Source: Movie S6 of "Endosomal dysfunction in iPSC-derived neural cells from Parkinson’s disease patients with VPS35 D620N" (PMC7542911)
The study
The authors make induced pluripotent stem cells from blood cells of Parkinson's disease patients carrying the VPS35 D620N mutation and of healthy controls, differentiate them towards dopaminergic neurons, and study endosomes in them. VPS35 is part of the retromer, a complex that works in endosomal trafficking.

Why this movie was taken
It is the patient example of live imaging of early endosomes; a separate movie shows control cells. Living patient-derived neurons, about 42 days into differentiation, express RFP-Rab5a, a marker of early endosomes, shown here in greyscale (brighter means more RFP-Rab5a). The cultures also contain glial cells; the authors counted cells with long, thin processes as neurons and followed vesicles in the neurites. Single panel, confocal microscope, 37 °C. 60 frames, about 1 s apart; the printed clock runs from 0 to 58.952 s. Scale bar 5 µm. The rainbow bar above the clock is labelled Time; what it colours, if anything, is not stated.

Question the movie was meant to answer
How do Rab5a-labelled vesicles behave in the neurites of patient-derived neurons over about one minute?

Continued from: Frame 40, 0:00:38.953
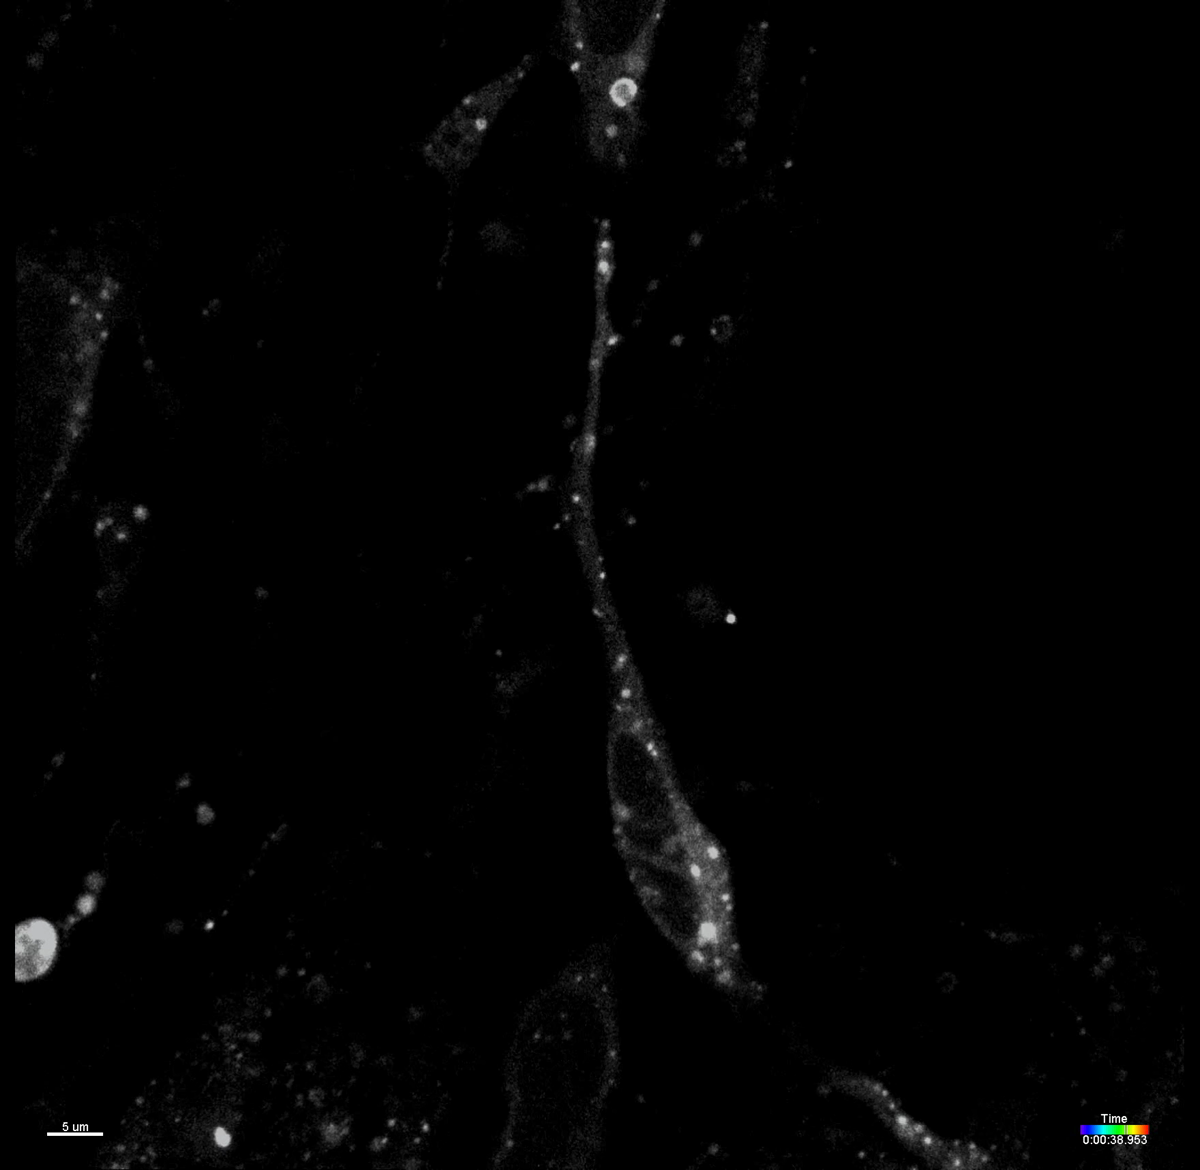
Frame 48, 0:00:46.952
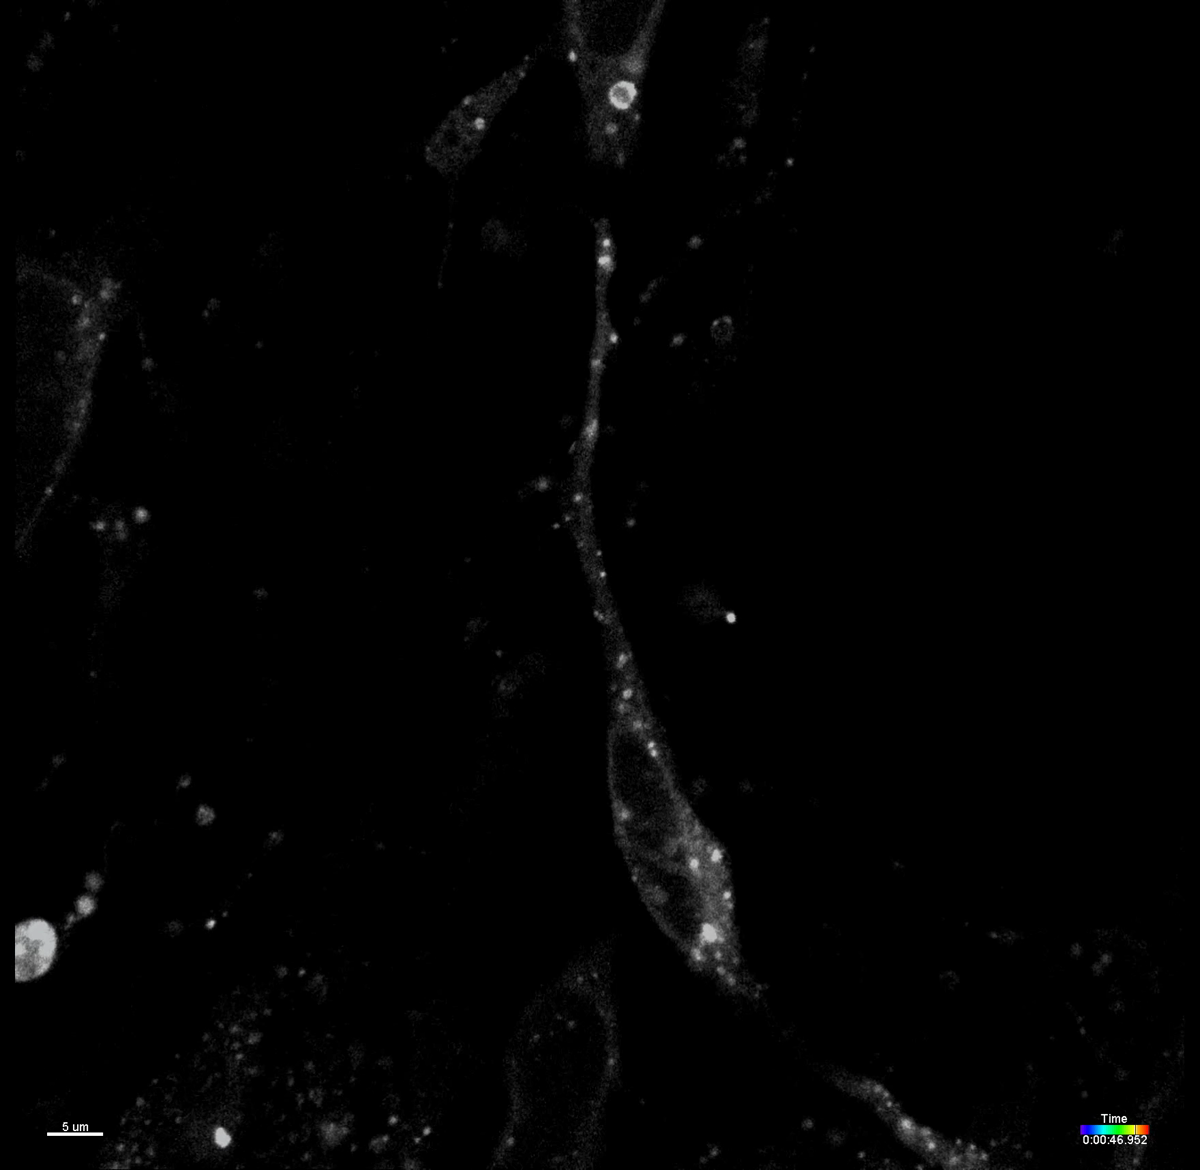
The slow transport in the soma is running down. The endosome that left the Rab5a cluster gains only about 0.6 µm more in these eight seconds, under 0.1 µm/s on average and less than half its earlier pace. Its motor has probably detached, or is stalling against a tether, crowded cytoplasm or an opposing motor. The compact mass it left behind stays in place.

Midway along the neurite, the single spot that replaced the earlier pair shifts about 1.2 µm toward the tip, mostly in the last few seconds, and becomes drawn out along the shaft. A short kinesin-driven step would fit, but microtubule polarity is unknown here, and two endosomes could be sliding apart.

Near the tip, two bright endosomes close from about 2 to 1.5 µm yet remain separate. A faint endosome between midshaft and soma steps about 0.8 µm toward the tip in the first second and then holds, while most other shaft puncta barely move. The pair beside the probable nucleus stays two touching puncta, so stable docking still fits best. The neighbouring cell's ring persists, though one edge punctum is lost, perhaps out of focus.

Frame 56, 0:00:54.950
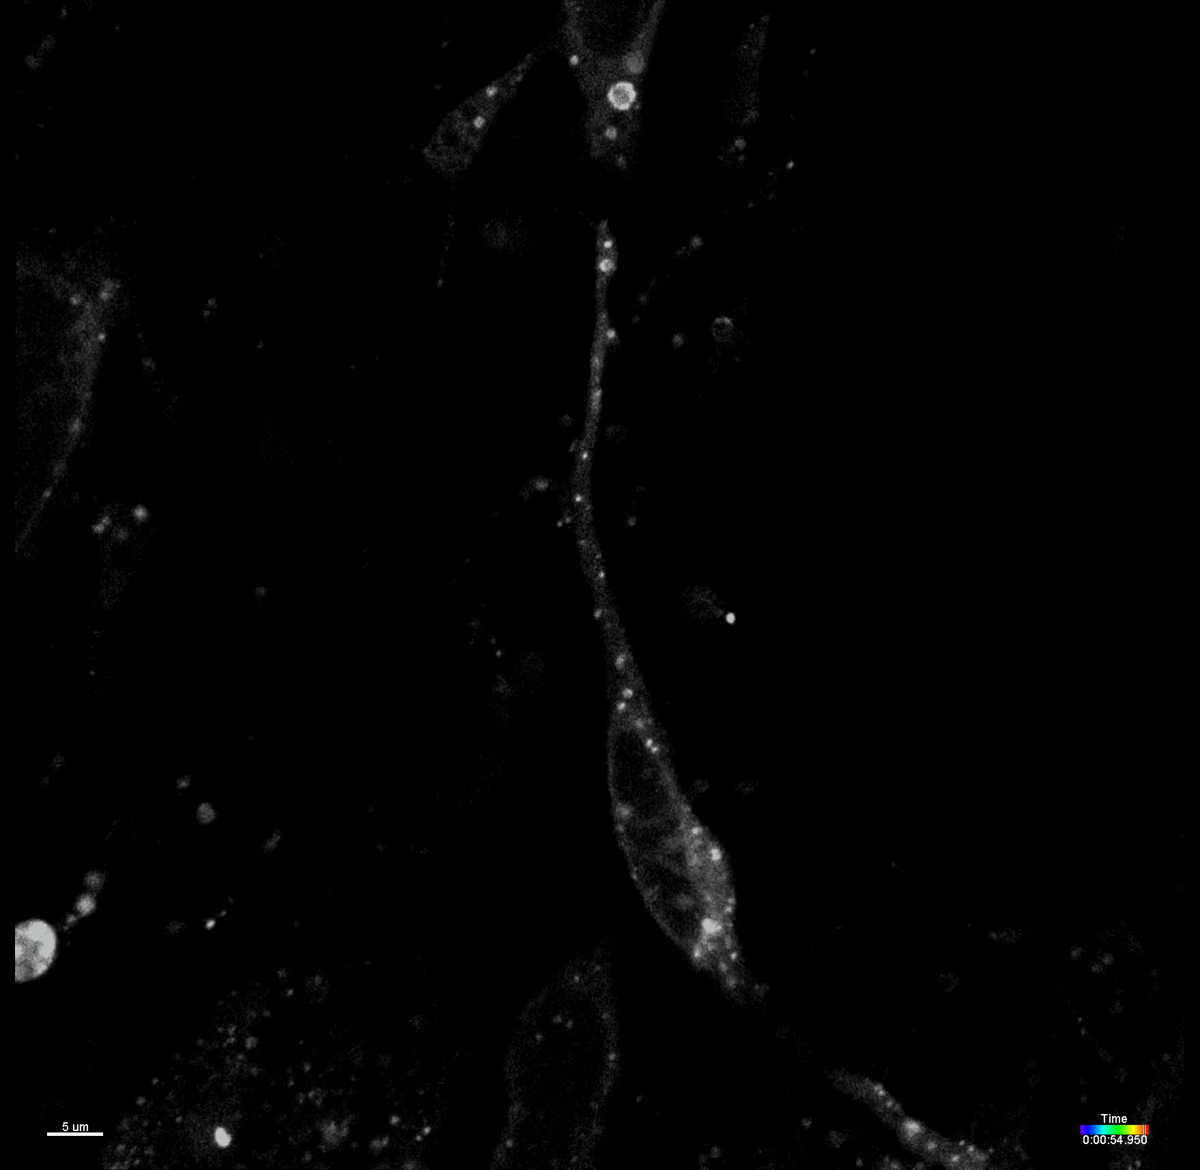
Directed movement resumes in a few early endosomes while most stay confined. Midway along the neurite, the drawn-out Rab5a spot pulls apart. Its leading part creeps about 3 µm toward the tip over the eight seconds, at roughly 0.4 µm/s, while a trailing part holds its place until the last second and then gives way to a compact punctum about 2 µm nearer the soma. The two end 5–6 µm apart. This favours two endosomes sliding apart under opposite motor pulls, with the trailing one probably just released into a fast run; division of a single stretched endosome remains possible.

In the soma, the endosome that had left the cluster fades without moving, over about two seconds, probably by leaving the focal plane. A smaller punctum then appears about 2 µm nearer the neurite and advances about 1 µm more in the last second. Since the first had faded in place before the second came into view, these are probably different endosomes, and the smaller one is moving at motor speed.

At the neurite's base, a punctum appears beside a bright one and drifts about 0.7 µm toward the soma, stopping at a dimmer endosome already there. The tip pair separates to nearly 2 µm, so its approach did not lead to fusion. The docked pair and the neighbouring ring persist.

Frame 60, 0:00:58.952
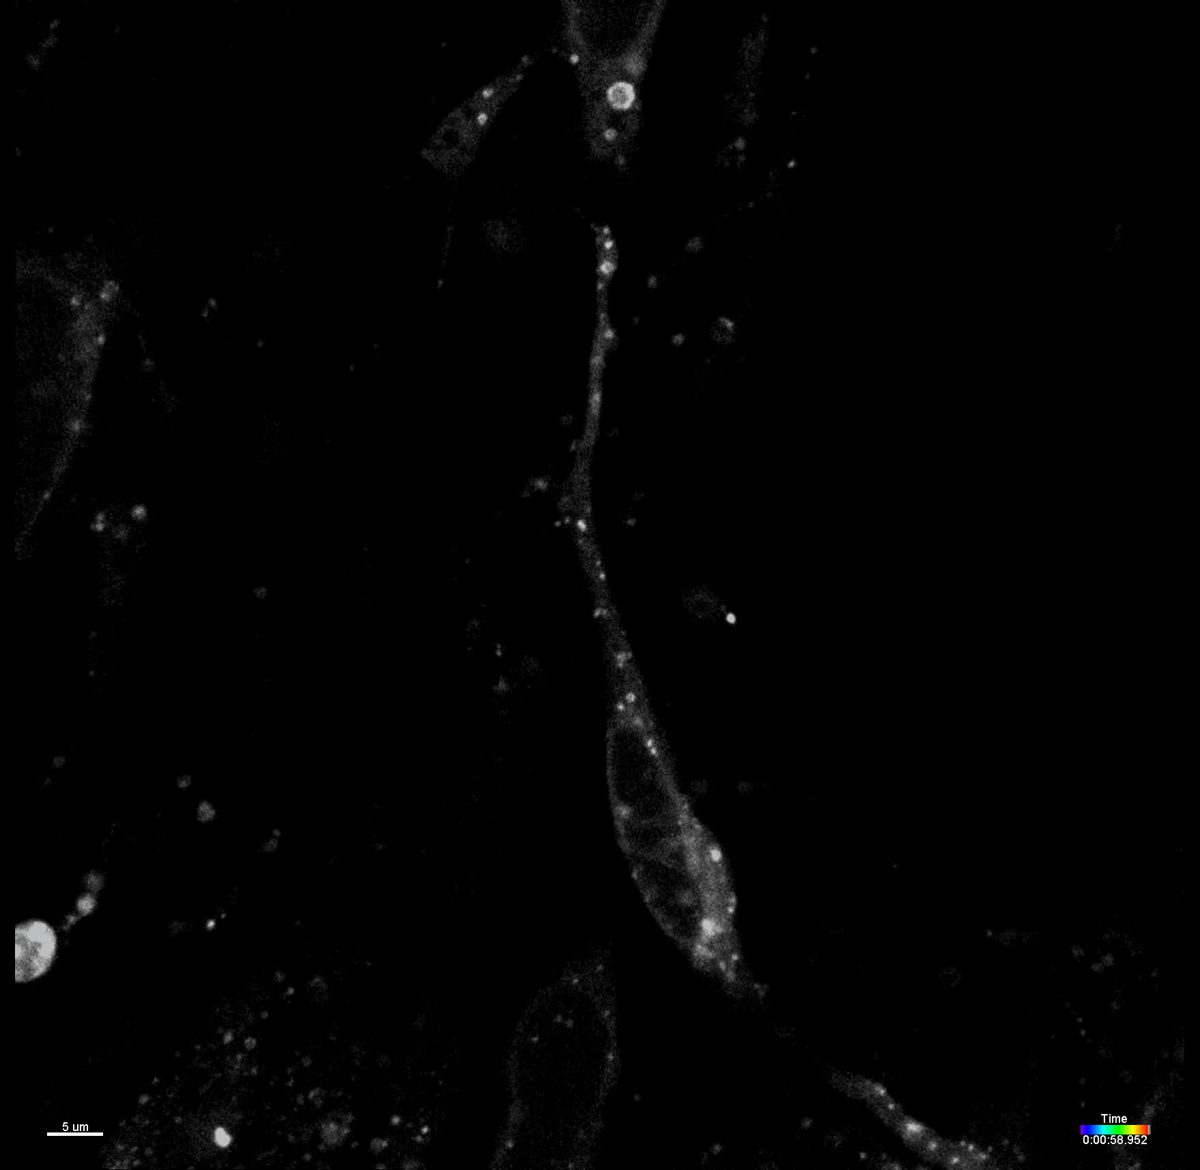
The early endosome that set off from midway along the neurite now makes the clearest motor-driven run of the movie. It covers nearly 4 µm toward the soma in two seconds and reaches a nearly stationary endosome. A single brighter Rab5a punctum then continues another 2.4 µm or so in two seconds, slowing as it goes, and leaves the stationary endosome's place empty. Its brightness is close to the sum of the two, so the runner has probably picked up the resident and carried it along, docked or fused; the slightly elongated final shape cannot decide between these. At up to about 2 µm/s this is probably dynein, if microtubule plus ends point toward the tip; fast Rab5 runs in mouse hippocampal axons average about 1.9 µm/s and are mostly toward the soma (PMC6385319).

In the soma, the small endosome continues about 1.5 µm toward the neurite in two seconds and then fades, probably out of focus. A brighter one at the soma's edge, about 6.5 µm from the dense mass, stays where it is.

The tip endosomes, docked pair and ring barely change. Over the minute, most endosomes were confined, with occasional bursts of transport in both directions; attributing that to D620N needs comparison with controls.

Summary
Rab5a sits on early endosomes, where it promotes tethering and fusion; in neurons, dynein and kinesin move these endosomes along microtubules. In this probable neuron, RFP-Rab5a marks puncta spaced along the neurite and crowded at the far end of the soma. Most endosomes shifted by less than about 1 µm throughout, which suggests tethering, crowding or balanced motors. Short runs broke this pattern: about 2 µm toward the soma at 2–4 s, and between 23 and 29 s about 2 µm toward the tip and nearly 2 µm toward the soma in two others. In the soma, the largest Rab5a mass slid about 1.6 µm and partly back between 18 and 31 s, and an endosome beside it drew away until about 47 s, slowed and faded. Midway along the neurite, spots separated, came together and separated again. From about 54 s, one of these ran some 8 µm toward the soma in 5 s, met a nearly stationary endosome, and a single brighter punctum travelled on. Dynein probably drove this run, if the microtubule plus ends point to the tip. A touching pair beside the probable nucleus and a Rab5a ring in a neighbouring cell persisted throughout.

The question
In this neurite, most Rab5a endosomes stayed confined, usually within half to one micrometre, and a few made brief movements in both directions. Tip and shaft puncta keep similar positions in the frames at 0, 14.952, 30.952 and 46.952 s; the clearest run, between about 54 and 58.952 s, reached about 2 µm/s. Endosomes met, separated and sometimes overlapped, but no fusion or fission was proved. In the single control movie most endosomes also stay in place, with occasional runs, one of about 13 µm toward the soma in 15 s, so confinement is not itself a mark of the mutation. The movie answers the question partly: it shows behaviour in one main neurite, at one frame per second and in a thin optical section, so identities were sometimes lost. Any effect of D620N needs measurements across many patient and control cells.

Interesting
1. Two endosomes beside the probable nucleus stay paired for most of the minute, nearly merge from about 23 to 28 s, then separate again. Tethering may outlast or fail to trigger fusion. I am moderately confident of docking; two-colour cargo imaging at higher resolution could detect content mixing.

2. A Rab5a ring about 2 µm wide in the neighbouring cell survives all 59 s. This is probably a stable, swollen endosome, but Rab5a overexpression could cause it and the cell may be glial. I am confident of the ring, not its cause; staining endogenous Rab5, EEA1 and LAMP1 in patient, control and gene-corrected cells, with a neuronal marker, would test it.

3. The endosome running in the last seconds seems to pick up a resident endosome: the punctum that travels on is about as bright as both together, and the resident's place is left empty. I am fairly confident that they move together, not that they fused; faster imaging with two cargo colours would decide.

